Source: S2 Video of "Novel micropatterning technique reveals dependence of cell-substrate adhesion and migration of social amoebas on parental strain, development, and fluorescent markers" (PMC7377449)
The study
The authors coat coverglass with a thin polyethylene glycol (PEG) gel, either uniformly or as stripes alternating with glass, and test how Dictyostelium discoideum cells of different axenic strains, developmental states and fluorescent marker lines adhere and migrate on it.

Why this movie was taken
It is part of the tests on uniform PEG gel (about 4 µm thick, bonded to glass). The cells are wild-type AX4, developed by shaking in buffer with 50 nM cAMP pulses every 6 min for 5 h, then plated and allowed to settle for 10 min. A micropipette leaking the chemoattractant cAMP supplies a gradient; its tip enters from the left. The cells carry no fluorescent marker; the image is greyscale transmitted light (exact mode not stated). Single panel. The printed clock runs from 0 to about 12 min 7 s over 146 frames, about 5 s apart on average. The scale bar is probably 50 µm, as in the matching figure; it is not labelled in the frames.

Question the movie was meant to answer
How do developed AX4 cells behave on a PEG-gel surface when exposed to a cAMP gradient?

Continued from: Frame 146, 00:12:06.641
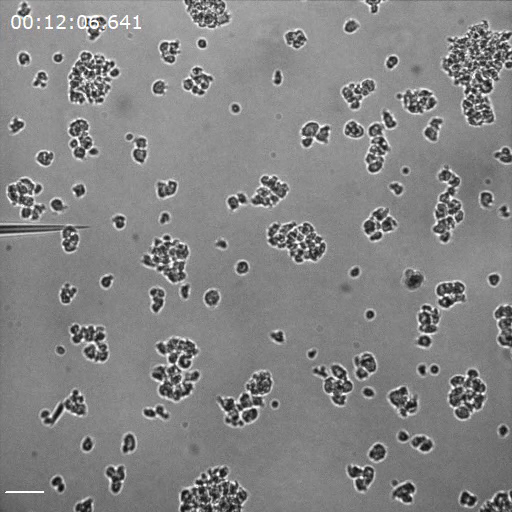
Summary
Starved, cAMP-pulsed Dictyostelium normally turns a cAMP gradient into receptor, Ras/PI3K and actin activity at the front and myosin II contraction at the rear. Crawling also needs grip, which on glass falls at least tenfold in the first 6 h of development [PMC4172474]. On PEG, the cortex kept working but gave no visible directed travel.

At 0:00 the cells were mostly round, single or in small groups. Through 12:07 they extended and withdrew knobs and spikes, while many free cells and clumps slid in a shared direction. That direction turned from roughly along the pipette's axis to across it at about 2:55, although the pipette stayed still. The drift quickened around 4:20-4:40 and nearly stalled around 9:20-10:30. Cells beyond the tip moved the same way, and bodies floating above the gel streamed with them early on and at about 3:25-3:40, so flow explains most displacement. Clumps pivoted faster than cells crawl, suggesting weak anchorage.

Cell-cell adhesion captured drifting neighbours. Contacts often broke and stacks opened, yet many small groups had joined larger clumps by the end. Rim cells of the largest aggregate became tapered at 5:15-5:50, lengthened by 7:45, then shortened by 8:30-9:20. The clumps did not follow their protrusions.

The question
On PEG, developed AX4 cells stayed mostly rounded and protrusive, clumped together and drifted, without convincing chemotaxis. The movie answers this behavioural question clearly: cells did not converge on the tip along the pipette's axis, and they covered about 8% of the area around it at both start and end. One cell was carried straight past, about 30 µm in front of the tip (5:50-6:20). Cells that reached the shaft (5:15, 12:07) arrived with the drift; the first crossed it and left. In the companion movie of developed AX2 cells on the same kind of gel, cells elongated and converged from all sides, and cover near the tip rose from about 11% to 41% in a similar time. The gel and pipette method can therefore support chemotaxis.

The cause is answered only partly. Sliding and pivoting fit weak traction, and transient tapered cells (7:45) show that polarisation remains possible. However, the movie does not measure adhesion, the cAMP gradient or receptor signalling, and has no glass control. Failed sensing, an ineffective gradient in this run, flow disturbing the gradient or incomplete settling could contribute, and slow crawling could hide within the drift.

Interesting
1. Rim cells polarise more clearly than free cells (7:45), then retract (8:30-9:20). Neighbours may supply the traction that PEG lacks. Confidence is moderate for the shape change, low for the cause, since splaying could look similar. Image an F-actin reporter in mixed, sparsely labelled clumps, with and without cell-cell adhesion mutants.

2. Several small round cells barely move while lobed neighbours slide. They may grip better, meet less drag or sit on gel defects; some could be dying. Confidence is high for the difference, low for its cause. Apply calibrated flow, image contacts by interference reflection and add a viability dye.

3. Two bridged clumps round into one mass around 10:20 with little drift, suggesting active compaction as well as passive collision. Confidence is low to moderate because stacking could mimic it. Stop the flow, image in three dimensions, and compare myosin II-null cells, latrunculin treatment and cell-cell adhesion mutants.

